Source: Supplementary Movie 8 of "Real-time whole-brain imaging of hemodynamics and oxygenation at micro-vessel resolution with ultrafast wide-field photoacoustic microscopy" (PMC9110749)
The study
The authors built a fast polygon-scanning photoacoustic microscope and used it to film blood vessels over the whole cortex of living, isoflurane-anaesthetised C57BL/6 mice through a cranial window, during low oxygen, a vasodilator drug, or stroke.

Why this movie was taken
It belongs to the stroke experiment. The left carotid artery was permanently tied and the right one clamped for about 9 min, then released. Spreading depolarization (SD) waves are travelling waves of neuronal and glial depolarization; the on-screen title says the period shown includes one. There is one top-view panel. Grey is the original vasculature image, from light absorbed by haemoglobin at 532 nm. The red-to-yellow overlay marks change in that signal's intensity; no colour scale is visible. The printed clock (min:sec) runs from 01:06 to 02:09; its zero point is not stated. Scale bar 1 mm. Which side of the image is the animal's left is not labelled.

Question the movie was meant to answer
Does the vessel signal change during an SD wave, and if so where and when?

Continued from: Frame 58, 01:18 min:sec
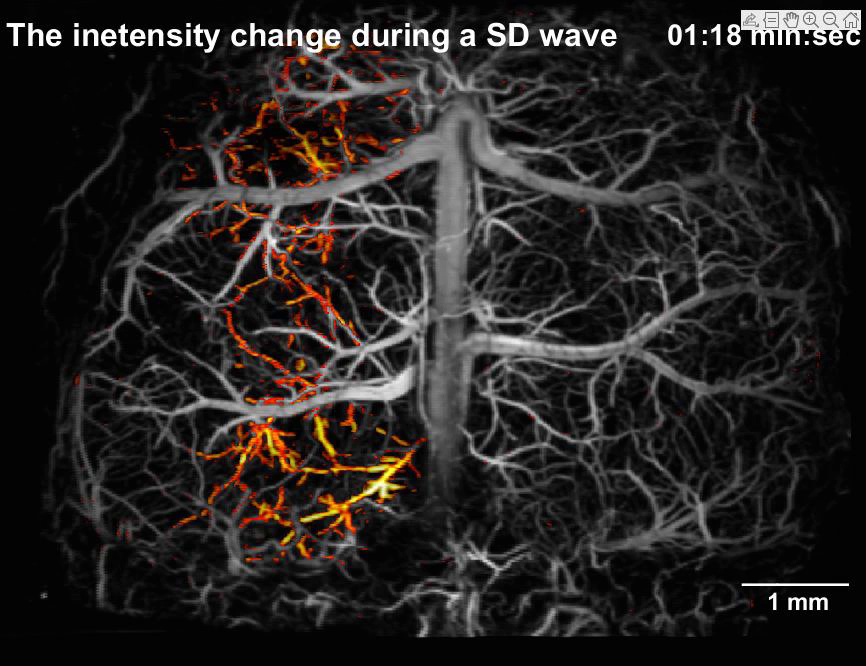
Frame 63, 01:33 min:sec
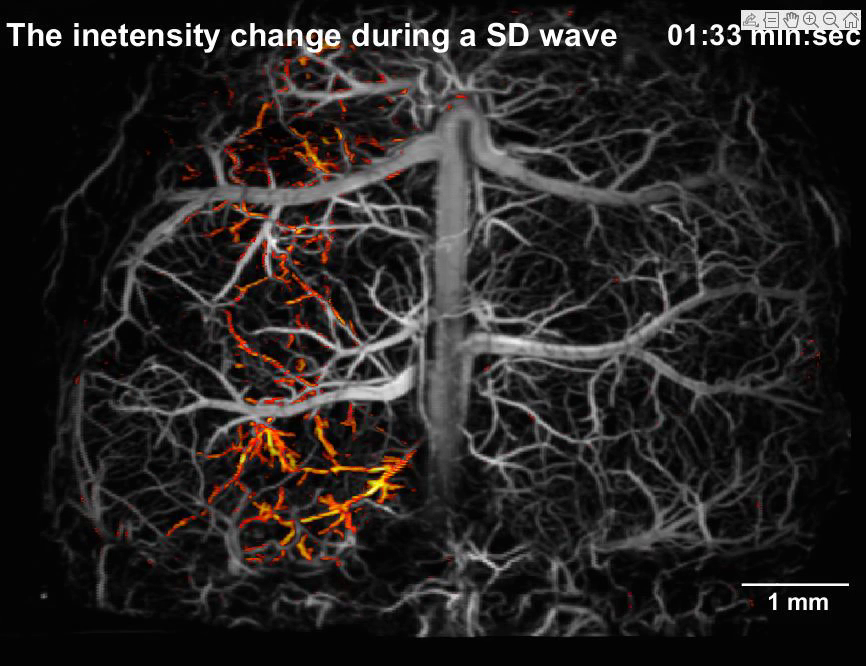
The SD-like response has stopped spreading and is starting to wane, slowly and across most of the affected hemisphere. No organised new group of vessels joins in these 15 s, when a typical front would cover about 0.5–1.25 mm. The depolarization has probably left the visible cortex or ended, although tissue whose vessels react too weakly could hide it.

The long slanting vessel in the rear cortex passes its peak, its strongest change shrinking to a short medial part. The forward branches and central cluster also thin, while the posterior-lateral branch stays strong toward its tip. Fading therefore does not simply repeat the order of recruitment.

Most vessels remain changed, some more than a minute after recruitment. In other work, vascular tone can stay disturbed after SD while neurons restore their ion gradients, and ischaemia slows that recovery by limiting energy. That may apply here, but the overlay reports neither ion recovery nor flow. The opposite hemisphere still shows only specks.

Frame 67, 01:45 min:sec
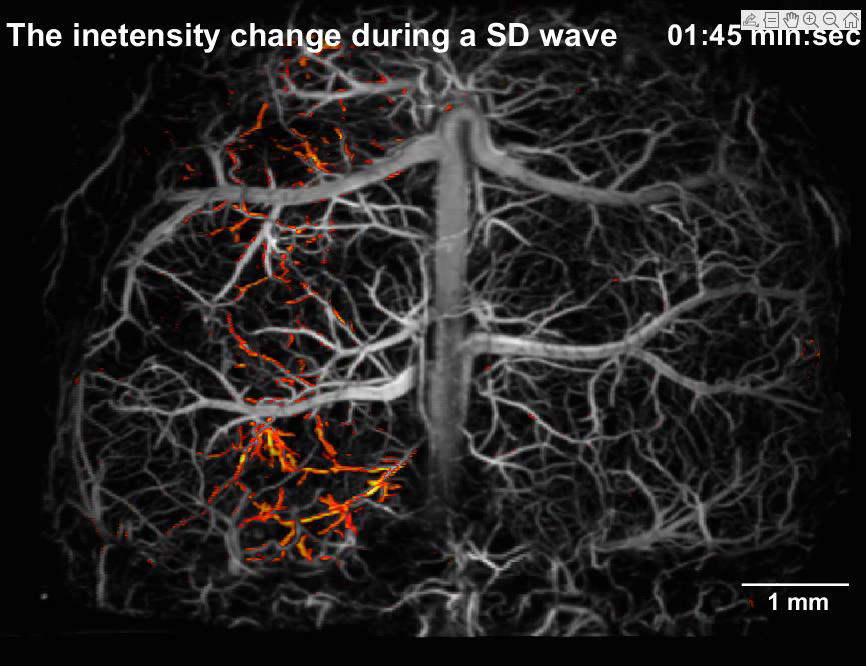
The affected hemisphere's constricted vessels are now relaxing back toward their earlier blood content, with no new group recruited. The change fades fastest in the central and forward cortex, where the forked vessel loses more than half its overlay strength in these 12 s and the medial cluster nearly as much. The posterior-lateral branch shows a local exception: strong to its tip at +93 s, its outer half thins from about +99 s to broken traces by +105 s. That tip was the branch's last part to be recruited yet fades first. A small vessel behind the medial part of the rear vein also loses its change, and the slanting vessel's medial end weakens.

Onset took a few seconds in each vessel, whereas fading takes tens of seconds. A passing front probably switched tone abruptly, while recovery depends on each territory clearing potassium and other vasoactive signals, work that ischaemia would slow. Weakly changed vessels would also drop below the overlay's threshold first, exaggerating local differences.

The fan of branches behind the rear vein and the rearmost cluster remain strongly changed, so recovery is incomplete. The opposite hemisphere shows only specks.

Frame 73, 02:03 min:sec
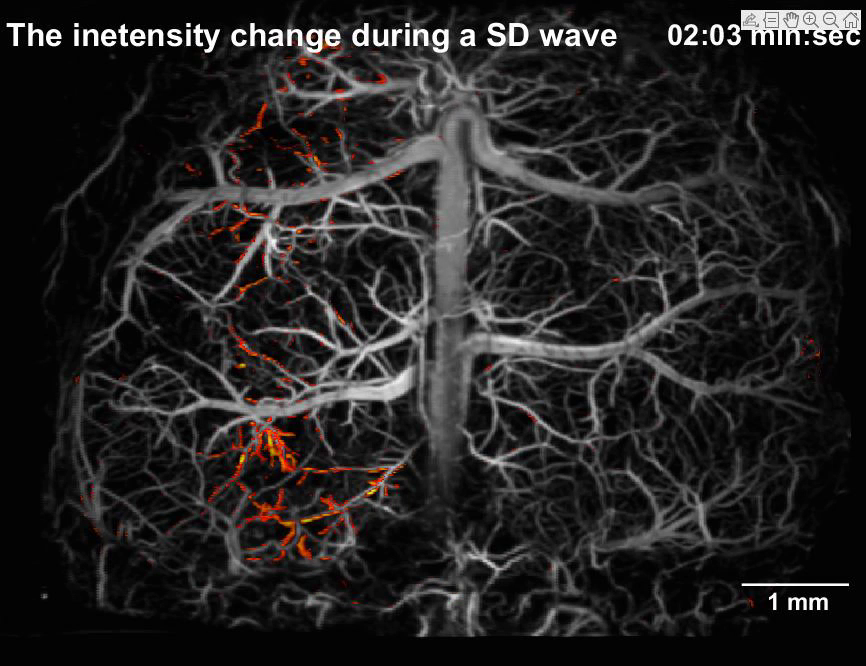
The affected hemisphere's small vessels continue to relax, and no new group joins, so the depolarization front itself is probably gone from the visible cortex while its vascular aftermath clears. A short branch behind the rear vein, just medial to the fan, shows the pace: strong at +105 s, it breaks up from about +114 s and is nearly clear by +123 s. The transverse and slanting vessels thin over the same period, and so do the forward branches, which recover their visible outline as blood returns.

The fan weakens but stays strongly changed almost 80 s after it was recruited, whereas the slanting vessel, recruited about 24 s later, is already more faded. Across the hemisphere, territories recruited later tend to clear later, but only loosely: the first branches recruited held their change longest, while several later ones cleared faster. Recovery therefore seems set by each vessel and its surroundings as much as by when the front passed. Local differences in residual flow, potassium clearance or vessel reactivity could explain this, but the overlay cannot separate them.

The response remains one-sided, with only specks opposite, and recovery is still incomplete.

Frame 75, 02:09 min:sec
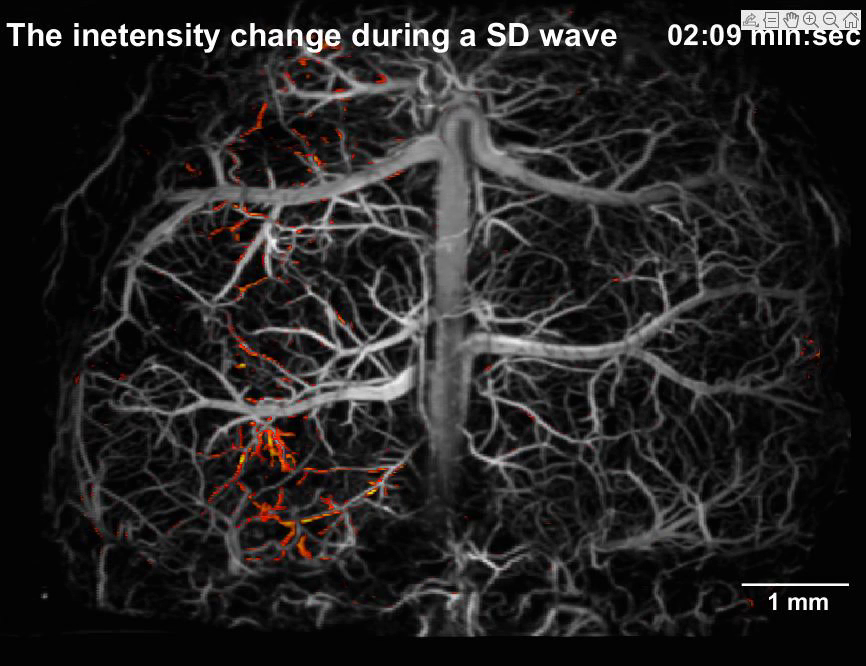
The affected hemisphere's vessels keep almost the same pattern over these last 6 s, but the change goes on fading: the flagged area shrinks by about a tenth, much the same pace as in the preceding half minute. The fan behind the rear vein, the transverse and slanting vessels and the sparse forward branches are still marked, with no new recruitment. Recovery is therefore slow but not paused, leaving haemoglobin content low in some vessels more than two minutes after clock zero. Lingering vasoactive signals or poor residual flow may hold tone away from baseline.

Across the movie, the vessel signal does change in a way that fits an SD wave: small vessels in one hemisphere lost haemoglobin over about 75 s, starting beside a large lateral vein and spreading at millimetres per minute, mainly backward, then recovered unevenly and incompletely. Specks alone appear opposite. Depolarization itself was not measured here. The fall in signal, with large veins holding steady, fits the vasoconstriction the authors describe, as in the spreading ischaemia reported by other groups (PMC9259535).

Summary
Pial arteries supply the mouse cortex and surface veins drain it to the midline sinus. Carotid occlusion limits energy for ion pumping. In other work, failing cells depolarize, recruit their neighbours and disturb vessel tone as the wave creeps outward. Here the 532 nm signal mainly reports vessel haemoglobin, and the overlay marks its fall.

The clock counts down from 01:06 to zero, then up to 02:09. Before zero, only one fine segment slowly loses signal. Around zero, fine branches beside a large lateral vein constrict in one hemisphere, the patch the authors' close-up names as the origin of all five SD waves. By +24 s the response crosses separate venous territories, by +45 s it passes the rear vein, and by +69 s it includes a long slanting vessel in the rear cortex. Overall it moves backward about 3 mm in roughly 70 s, near 3 mm/min, a pace that fits SD. The flagged area peaks at +69 s, recruitment largely ends by about +81 s, and the response then wanes unevenly, with about a quarter of its peak strength left at +129 s. Large vein trunks keep their signal, and the opposite hemisphere shows only specks.

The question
Yes. Small vessels of one hemisphere, probably the left, on the side of the permanently tied carotid, lose haemoglobin signal from around clock zero, mainly progressing backward. The countdown 01:06 frame shows no flagged change, +3 to +6 s the first cluster, +54 s passage behind the rear vein, +69 s the widest involvement, and +129 s incomplete recovery. In the image beneath the overlay, vessels dim by roughly 15–30% in the frame before they are flagged, while vessels opposite hold steady. This agrees with the vasoconstriction the authors report, and with other work in which SD in ischaemic cortex cuts flow (PMC9259535). In vessels that may be veins, less filling could give the same fall. Depolarization was not recorded. The overlay alone cannot exclude slight movement among the forward branches.

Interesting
First, the slanting vessel dims along about 1.4 mm within 3–6 s, although tissue recruitment is slow. Conducted constriction could be added to the wave, or the front could meet the vessel broadside. Confidence is moderate. Faster imaging with potassium or voltage reporters, and blocking endothelial conduction, would test this.

Second, the response occupies a strip about 2 mm wide between midline and lateral cortex; it starts near the strip's lateral edge and largely spares the far lateral vessels. The strip might follow the border between anterior and middle cerebral artery territories, where perfusion could be lowest. Confidence is low, since sensitivity may fall toward the window's edge. Arterial mapping, flow imaging and repeated animals would help.

Third, recovery follows recruitment order only loosely: the rear cortex tends to clear last, but the origin's branches stay changed longest, and the posterior-lateral tip, recruited late, fades early. Local flow or potassium clearance may set recovery. Confidence is moderate for the pattern, low for the cause. Calibrated signal traces, vessel calibre and extracellular potassium recordings would test it.

